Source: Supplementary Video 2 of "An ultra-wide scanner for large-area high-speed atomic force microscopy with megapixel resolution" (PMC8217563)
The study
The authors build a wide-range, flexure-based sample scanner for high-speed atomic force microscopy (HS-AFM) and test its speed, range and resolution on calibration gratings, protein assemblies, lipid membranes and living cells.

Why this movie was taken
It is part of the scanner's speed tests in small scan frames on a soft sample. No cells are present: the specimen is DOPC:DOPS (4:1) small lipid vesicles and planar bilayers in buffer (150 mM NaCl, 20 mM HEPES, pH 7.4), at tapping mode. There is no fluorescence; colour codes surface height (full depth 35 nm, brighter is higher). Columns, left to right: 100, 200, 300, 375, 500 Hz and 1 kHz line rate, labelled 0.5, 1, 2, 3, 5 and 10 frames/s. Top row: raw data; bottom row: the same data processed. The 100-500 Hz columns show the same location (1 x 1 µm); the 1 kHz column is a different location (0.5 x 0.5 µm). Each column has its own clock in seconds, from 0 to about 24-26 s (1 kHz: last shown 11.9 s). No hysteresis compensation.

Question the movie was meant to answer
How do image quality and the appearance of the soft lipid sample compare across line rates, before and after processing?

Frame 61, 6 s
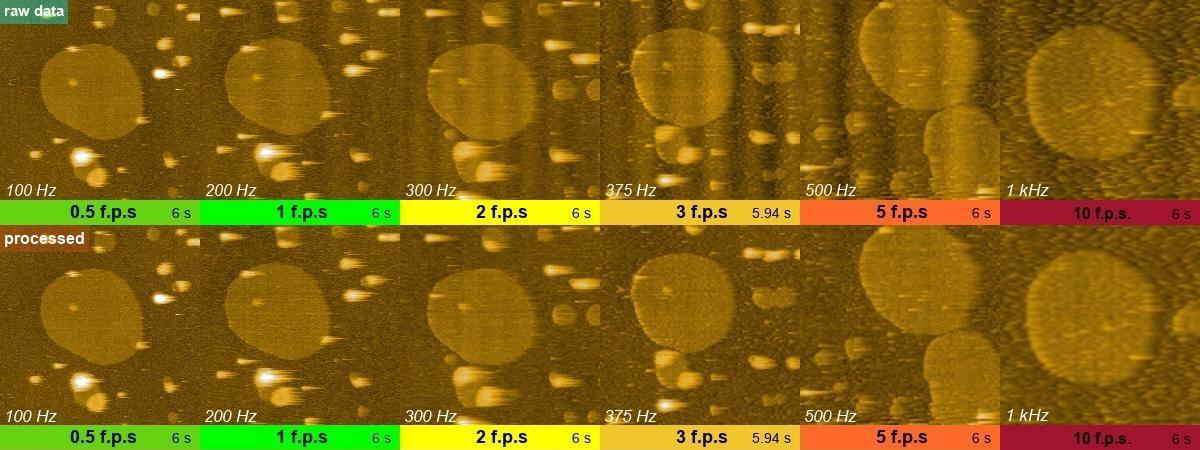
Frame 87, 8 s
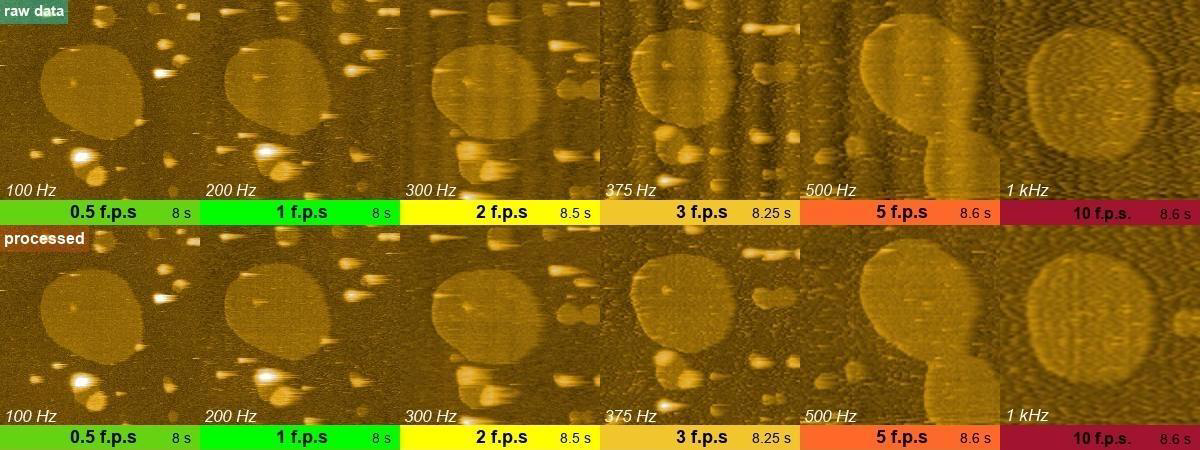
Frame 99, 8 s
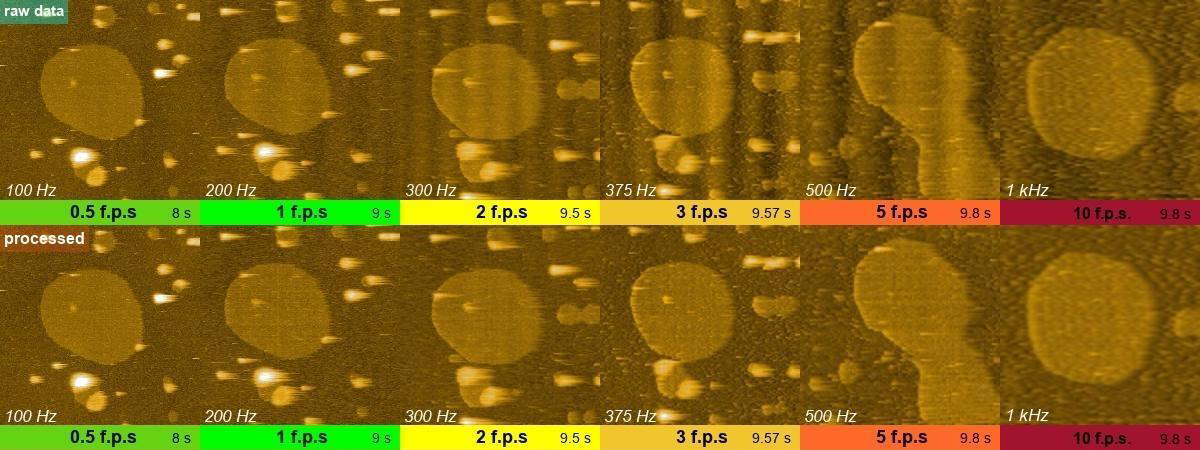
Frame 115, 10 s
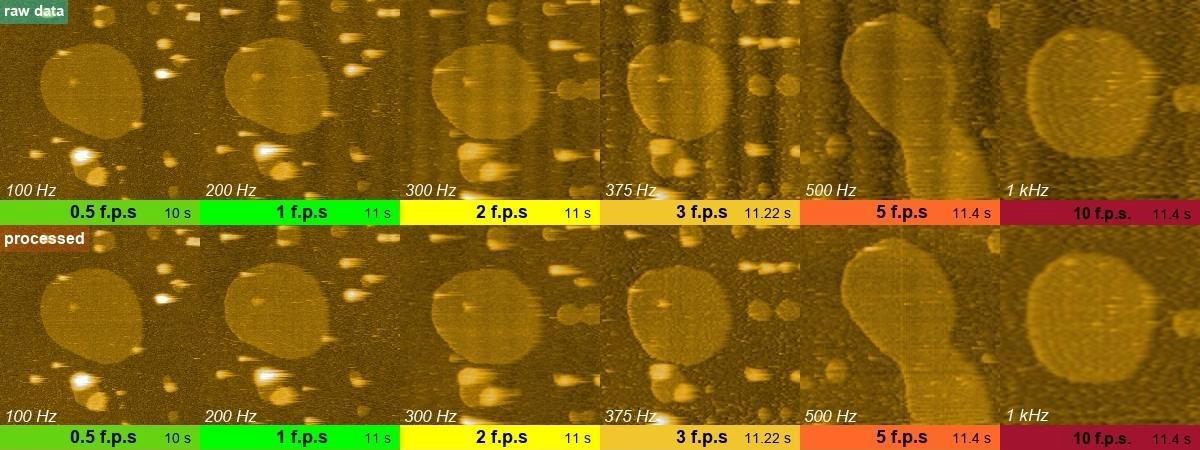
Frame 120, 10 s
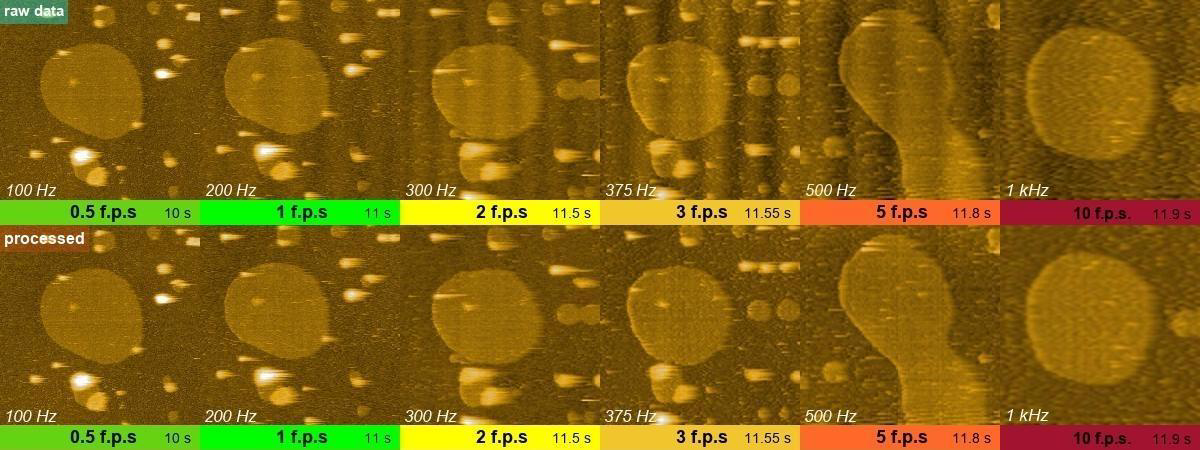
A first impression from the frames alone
Two bilayer patches sit edge to edge for over 7 s, then fuse suddenly. Frames: the two rims meet with a shallow seam and separate outlines from 0 s to about 7.4 s. The seam is then lost between 7.4 and 7.6 s, and the bridge widens to about 180 nm by 8.2 s, slowing afterwards. Knowledge: joining fluid bilayer edges shortens the exposed rim, and repeated AFM scanning is known to drag sparse DOPC on mica into larger patches. Inference: a long wait followed by fast opening suggests a barrier (hydration, DOPS charge, edge pinning or an unresolved gap) crossed by a rare fluctuation or a tip event. The field also shifts by about 80 nm around this time, so a mechanical disturbance or a change in scan position could have triggered the fusion.

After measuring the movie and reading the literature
Scanned membrane patches suddenly merge after seven seconds
In one recorded case, two flat lipid membrane patches lying edge to edge kept a faint seam between them for about 7 seconds of fast probe scanning, then merged within about 0.2-0.4 s, a kind of event the authors already put down to the scanning probe.

What cannot be tested comes first: the movie has no unscanned interval, no error channel and only one touching pair of large patches, so the cause of fusion is not established by these pixels.

What is seen is one event. Two lipid bilayer patches on mica lie edge to edge in the 500 Hz column, scanned every 0.2 s. Following the field motion, a dark line marks their contact until about 7.2-7.4 s and then disappears. Its mean depth is -7.1 grey levels against -3.2 inside the patch, and -2.9 after 7.6 s; raw and processed rows agree. A change-point search puts the break at 7.4 s in both rows (permutation p = 0.001). Single scans are weaker: 37 of 37 lie below the control median, but only 20 of 37 raw scans pass the 5% level. The seam is barely resolved at about 10 nm per line, so a tiny earlier join remains possible.

The bridge then widens, clearly from 7.8 s: 163 nm, then 216 nm at 8.4 s and 286 nm at 11.8 s. Width readings of 80-134 nm before 7.4 s are blur, and the 7.4 and 7.6 s values fall within that scatter.

The field shift is real and starts about 1 s before fusion. A vesicle and both patches move together by about 120 nm in y. Such motion occupies over a third of the recording, so coincidence is easy.

One display trap was removed. At 300 and 375 Hz the right edge folds back at scan turnaround, so the small patches that seem to merge or split there are mirror images. Folds near the 500 Hz neck are rejected: agreement 0.48-0.59, against 0.90 for the known fold.

The paper already reports this kind of event. The movie legend ascribes occasional fusion of contiguous patches above 375 lines per second to the tip; the main text names only vesicle rupture. My streak measure gave no clear sign of a tip disturbance at fusion, so I put a tip contribution at about 70% and spontaneous fusion at about 25%. The first reader's barrier is compatible with either, but one wait cannot show it. In Movie 4 one neighbouring pair stayed distinct for 40 min, but an intervening particle, annexin and calcium make it a poor control. The nearest outside paper describes edge shortening and hydration repulsion between patches.

What is new is one seam lifetime and one neck curve, of low interest.

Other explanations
1. Spontaneous fusion across an edge barrier, tip only watching: about 25%. For: no streak rise at fusion; merging of adjacent lipid patches is expected and stable gaps from repulsion are proposed for polymer patches. Against: the authors' attribution. One wait under constant scanning cannot show a barrier, or single out hydration, DOPS charge or pinning.
2. Field shift as trigger: about 5%. For: it begins about 1 s before fusion. Against: common motion of all tracked objects suggests a scan-position change or drift; about 46 nm/s is about 1% of the slow-axis speed (arithmetic). The field also moves during roughly 6-14 s and again after 23 s, over a third of the recording, so overlap by chance is easy.
3. Turnaround mirror artefact: excluded for the neck. Folding is real at 300 Hz (axis x=184, r=0.77) and 375 Hz (x=176, r=0.90). At 500 Hz before fusion, folds at the tested axes x=145-178 give mask agreement of 0.48-0.59, against 0.90 for the known 375 Hz fold; only the far-right edge (x=186, 0.88, 12 px wide) could fold. The neck is at x about 130-160.
4. A join below 10 nm already present before 7.4 s: not excluded.
5. Flattening artefact: excluded; raw and processed rows give the same break time.

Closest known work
PMC8217563 (source; passages, both supplements, Figs 1, 2 and 4 opened): same movie, same class of event, attributed to the tip. Left as new: only the seam lifetime and neck curve of this single event.
PMC9097520 (opened), nearest outside paper: supported lipid and polymer patches on glass and PDMS; merging expected because it shortens the edge; polymer patches keep a gap of about 100 nm until annealed, ascribed to hydration repulsion. Same: adjacent patches, edge barrier idea. Differs: giant vesicles, micrometre scale, no live seam-to-neck record, no tip role.
PMC7496922 (abstract only, not opened): HS-AFM tip disturbs streptavidin-biotin binding; different sample.
PMC12735085 (abstract only): peptide attack at patch edges.
Eight searches found nothing closer; they cover only titles and abstracts of open papers.

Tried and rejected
Phase correlation gave about 1.7 px of shift where tracking three objects gave 24; not used. The lowest-intensity path across the neck did not separate seam from no seam. Small doublets that seem to merge at 300 Hz and split at 375 Hz are mirror images from turnaround, not fusion and fission. A claim that every scan before 7.4 s shows the seam was narrowed: 20 of 37 pass the 5% level singly. Streaks as a sign of a tip event gave no clear support. A chance symmetry at x=144 (r=0.52) appears only after fusion, when the neck is itself symmetric.

